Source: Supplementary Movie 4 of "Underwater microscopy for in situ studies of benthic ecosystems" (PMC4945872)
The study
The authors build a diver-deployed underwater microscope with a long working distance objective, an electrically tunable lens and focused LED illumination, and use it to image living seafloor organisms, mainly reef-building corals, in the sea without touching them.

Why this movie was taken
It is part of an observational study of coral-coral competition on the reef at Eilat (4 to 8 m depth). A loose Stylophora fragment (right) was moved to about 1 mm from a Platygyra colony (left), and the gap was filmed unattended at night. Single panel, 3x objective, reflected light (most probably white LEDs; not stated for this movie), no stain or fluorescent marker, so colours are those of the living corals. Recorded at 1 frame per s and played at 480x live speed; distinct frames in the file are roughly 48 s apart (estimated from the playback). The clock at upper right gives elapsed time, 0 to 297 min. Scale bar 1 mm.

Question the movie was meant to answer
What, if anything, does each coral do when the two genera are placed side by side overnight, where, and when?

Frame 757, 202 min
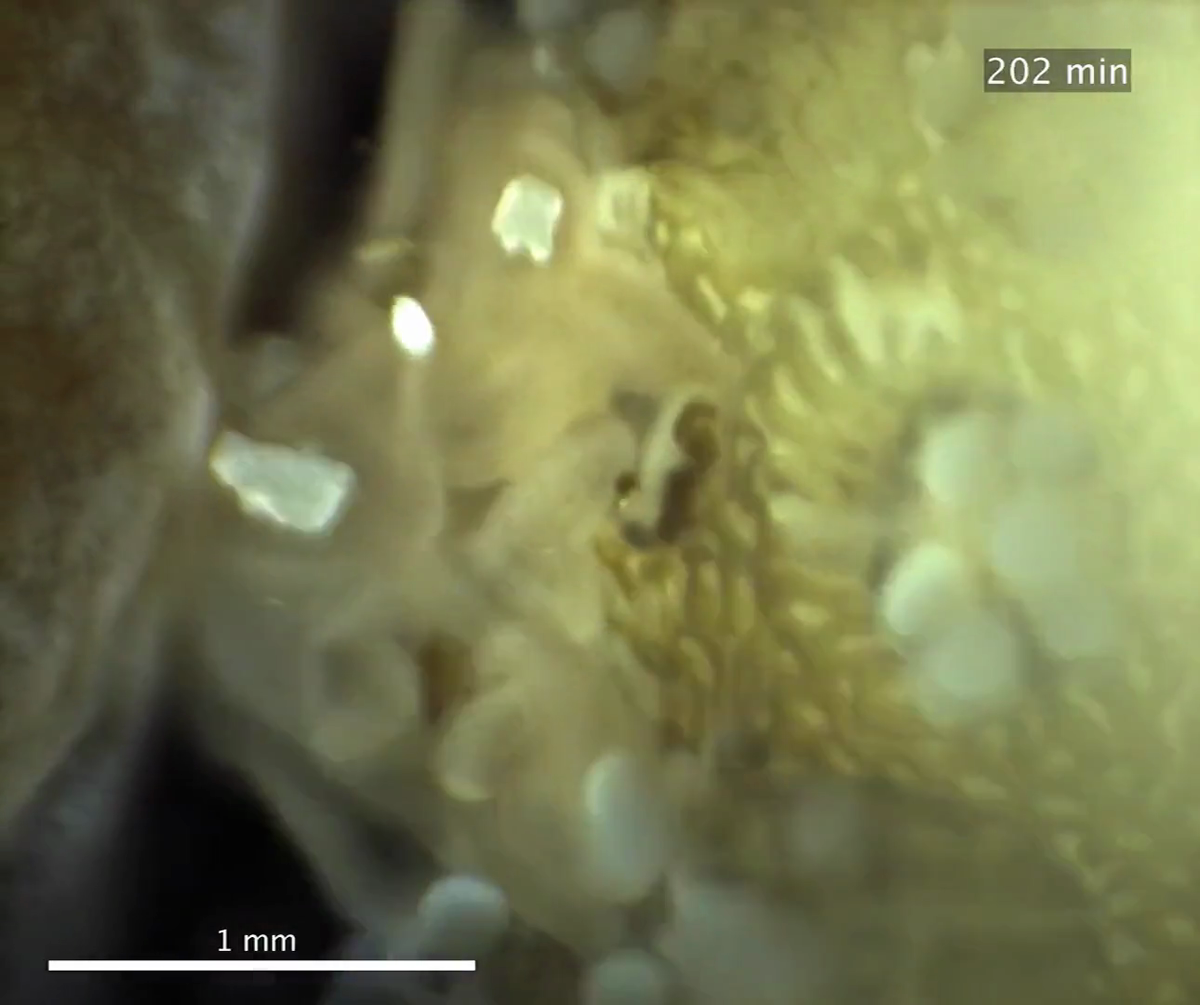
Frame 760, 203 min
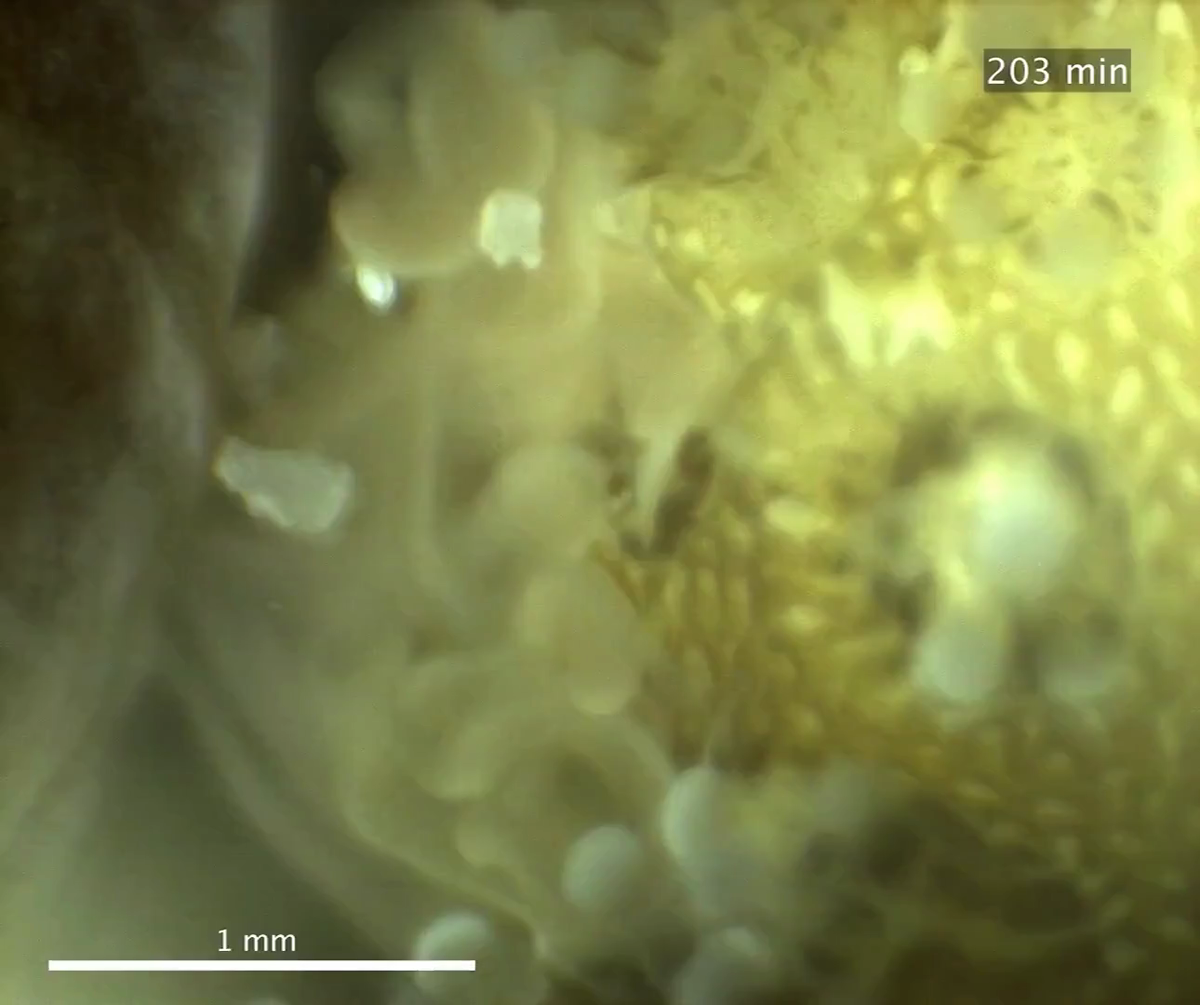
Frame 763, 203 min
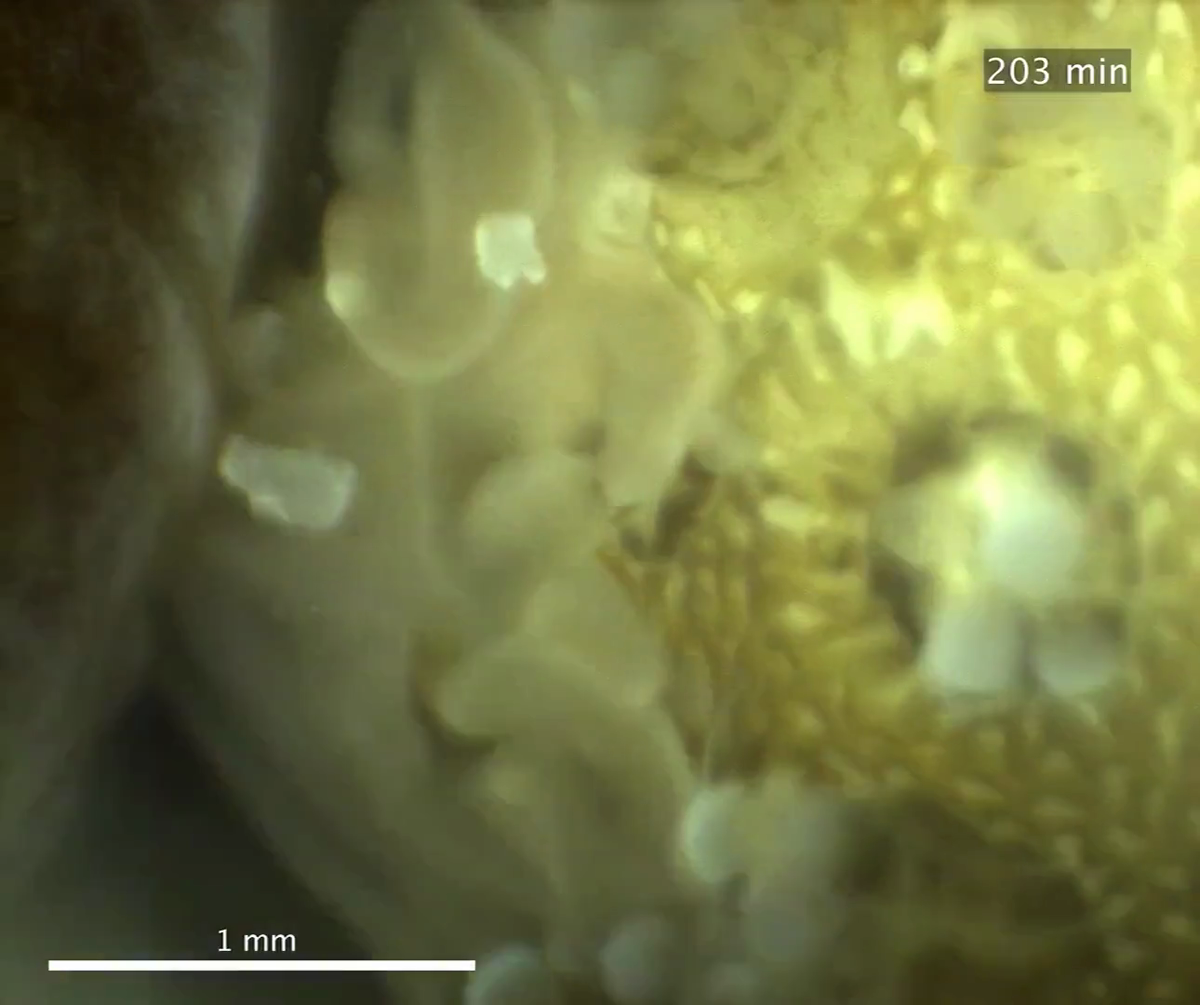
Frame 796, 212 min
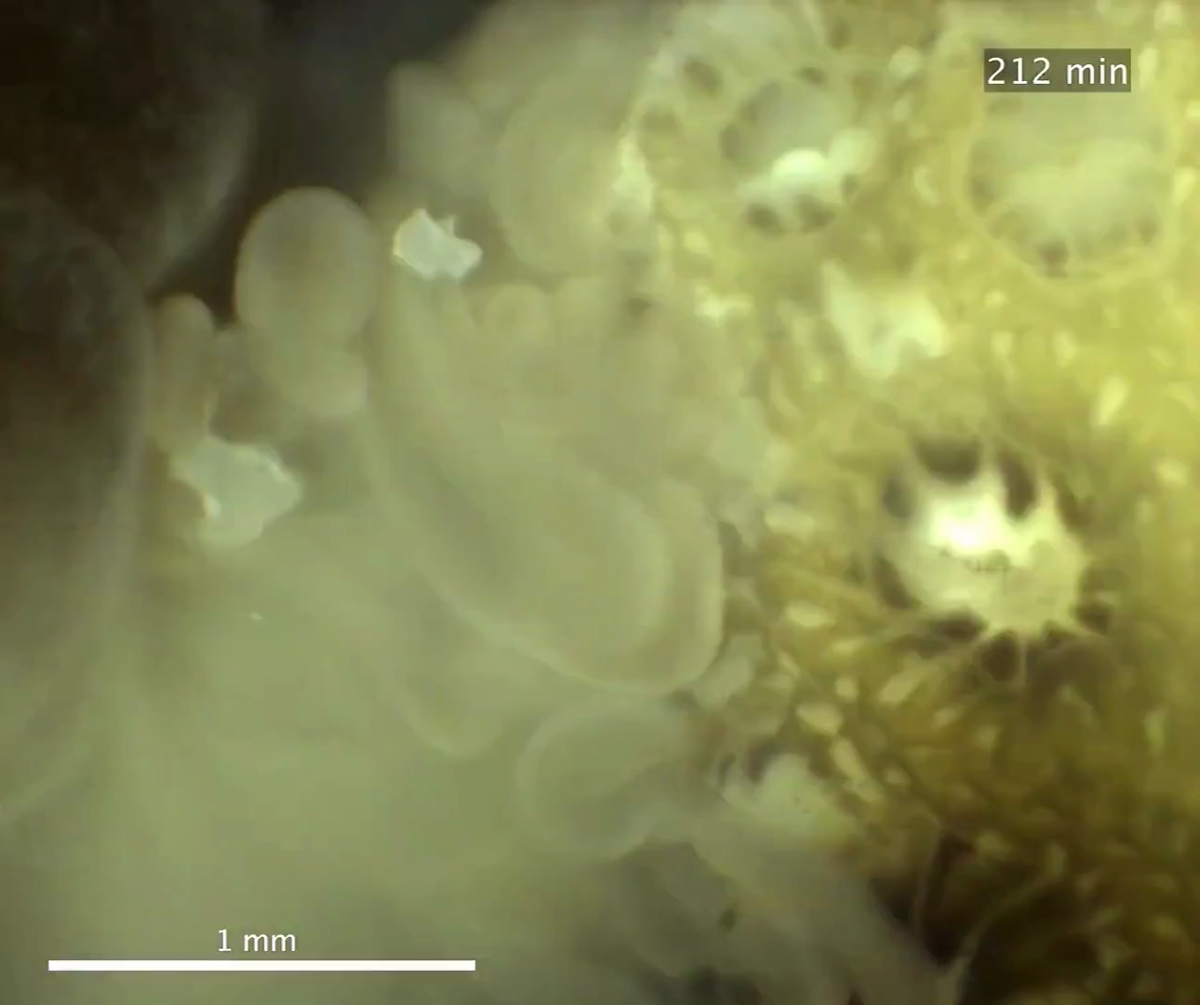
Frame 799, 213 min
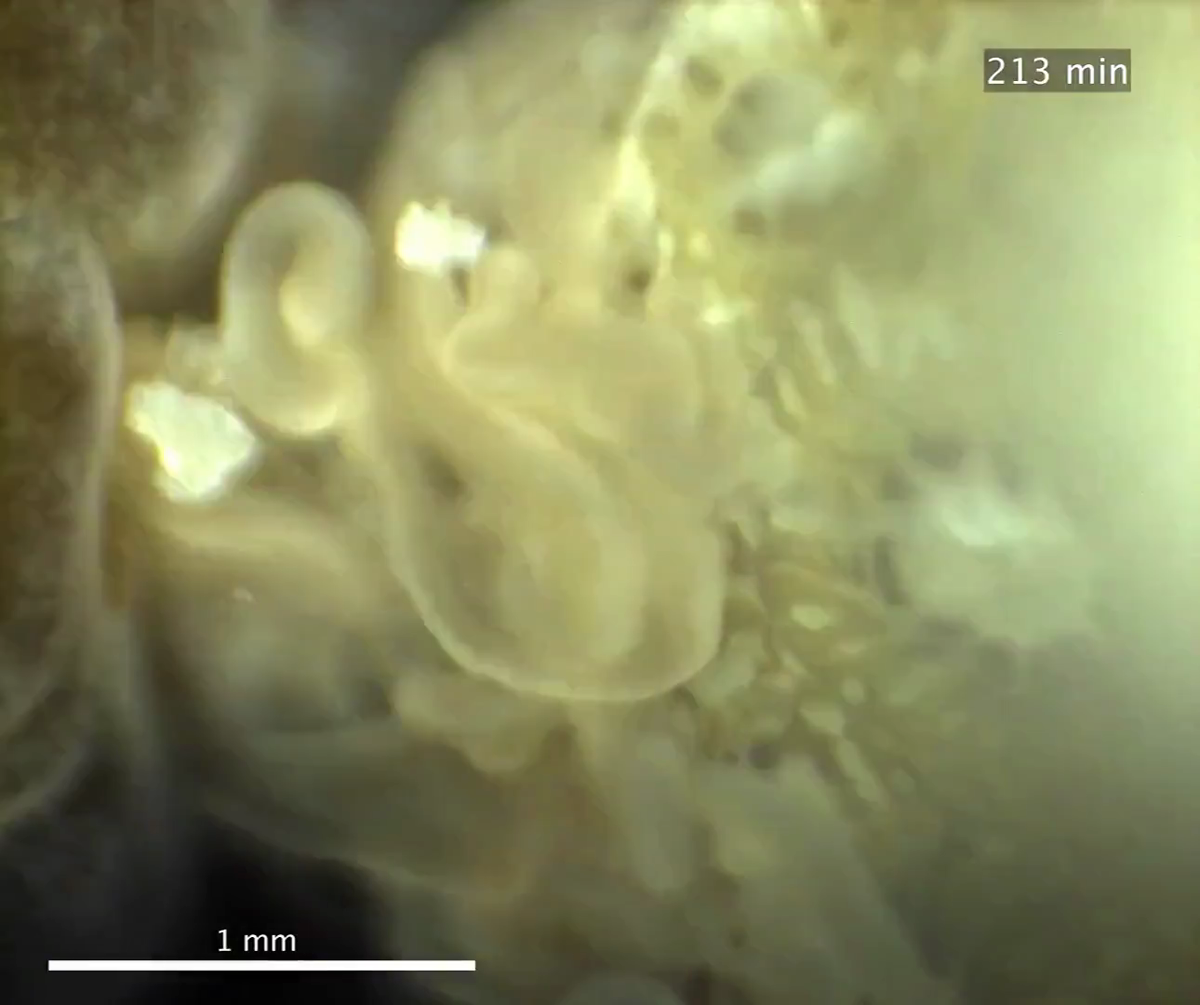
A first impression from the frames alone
Stylophora polyps withdraw slowly ahead of the visible filament front. Seen: the inner crown is open at 195 min, bunched at 202 min, down to three or so tips at 203-204 min, and a bare star by 212 min. Upper polyps also show stars or dark rings by then. Filaments visibly lap over the inner cup only at about 228-230 min. Established: polyps sharing coenosarc can signal through a nerve net, and a touched polyp usually retracts in seconds. Inference: a staged withdrawal over more than 10 min, in several polyps, fits a conducted or diffusing signal (venom, digestive products, alarm chemicals) better than a simple touch reflex. Tips within about 0.3 mm of the coils at 191-194 min keep an early direct sting possible.

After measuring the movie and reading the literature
Attacked coral's second-row polyp closes before filaments reach it
In one night-time attack by a Platygyra coral, one Stylophora polyp a row back from the edge closed about 15 minutes before the attacker's digestive filaments visibly reached its cup, but its tentacles had just been leaning toward the filaments, so touch is not excluded.

When the Platygyra filaments arrive, the Stylophora polyps close one after another. The question was whether the polyps behind the edge shut before the attack reached them, as if warned.

First, what is missing: no touch is resolved, no lone Stylophora was filmed at the same hours, and no tissue was cut. The cause is untested. The withdrawal ahead of the cup is seen in 1 of 5 polyps, in one attack.

For that polyp the closure is real. Open for about three hours, its crown shrank from about 1.1 mm at 187 min to a few tips at 203-205 min and a bare star by 208 min. A texture measure of whether tissue beside the cup is uncovered rose from 0.1-0.2 while open to 0.71 at 202.8 min and 0.77 at 206.5 min, and it detects the known opening at the start. Drift is small, and thick haze earlier came without closure. Coils were 0.33-0.5 mm from the cup during the last folding and reached its rim at about 222-225 min (by eye).

Several results weaken the warning idea. A cup is not a polyp's reach: at 191-192 min a chain of tips continuous with this crown lay about 0.1 mm from the coils, and at 197-199 min the crown leaned out again beside the lower polyp's tentacles, which rested on the coils. The final withdrawal began 1-2 min later. The crown had also bunched at 24-26 min, before the attack, and recovered, so partial shrinkage is ordinary. It bulged open again at 219 and 231 min with coils nearer.

The other four polyps suggest local causes. Edge and lower polyps withdrew with coils on them; the upper contracted when coils were about 0.1 mm away; the far one never became a star through 230 min.

Against my own reading: no touch is visible, about 0.2 mm seems to separate crown and coils at 197-199 min, and folding went on to 208 min at a distance. I favour contact-led local withdrawal (about 55%), then a dissolved cue (16%), a conducted signal (12%) and an unrelated contraction (11%).

No independent repeat exists: Movie 5 holds the same recording, and Movie 3 shows only one Stylophora polyp shrinking and re-expanding near filaments. The paper reports filament attack and digestion; its figures skip 130-240 min or show the aftermath. Polyp contraction on a stimulus is ordinary (PMC7287070). The original 1 frame/s recording from 188 to 210 min would settle whether tentacles touched coils.

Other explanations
1. Short-range dissolved cue (venom, digestive products, mucus), about 16%. For: slow, stepwise, continues at 0.33-0.5 mm from visible coils. Against: leaned toward coils at 197-198 min; bulged open at 219 and 231 min with coils nearer. No flow or tracer data.
2. Signal conducted through shared tissue, about 12%. For: edge polyp collapse at 190-193 min comes first. Against: 6 min or more of lag with a lean outward in between; far polyp did not become a star.
3. Spontaneous, prey or debris handling, or disturbance, about 11%. For: bunching at 24-26 min and part folding at 119 min before the attack. Against: no bare star in about 3 h, including dense haze at 141-177 min.
4. Unseen transparent or out-of-focus filament on the cup, about 6%. Filaments are translucent. Against: none visible over the cup in clear images at 208-211 min.
5. Focus or haze artefact: rejected; star sharp at 208.7 and 210.8 min.

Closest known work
Opened: PMC7287070 (passages), nearest mechanism: Euphyllia polyps contract within 30 s of GLWamide peptide and stay contracted at least 60 min. Same: coral polyp contraction on a stimulus. Different: applied peptide, no competitor, no polyp-to-polyp spread.
Opened: PMC4945872 (source, passages): same recording, reports attack and digestion, not the withdrawal.
Not opened, abstracts or openings only: PMC8795188 (Stylophora retracts after particle deposition); PMC7430897 (Galaxea sweeper tentacles, attacker side); PMC8466926 (Pocillopora colony integration, transcriptomic).
Colony-wide conduction of retraction is recalled only; 8 searches did not find an open paper on it. Left as new: timing and order of withdrawal in one filmed attack.

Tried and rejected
Haze or refocus as cause of an apparent closure: rejected. Stage drift: rejected for frames 729-869 (landmark matching is unreliable earlier, when tentacles cover it). Colony-wide simultaneous closure: not supported. Smooth one-way retreat: not supported. Withdrawal ahead of the front in several polyps: not supported, 1 of 5. Shrinkage alone as a sign of alarm: not supported, it also occurs at 24-26 min. Movie 5 as repeat: same recording. Lower-sector texture: uninformative. First, larger texture run returned nothing.

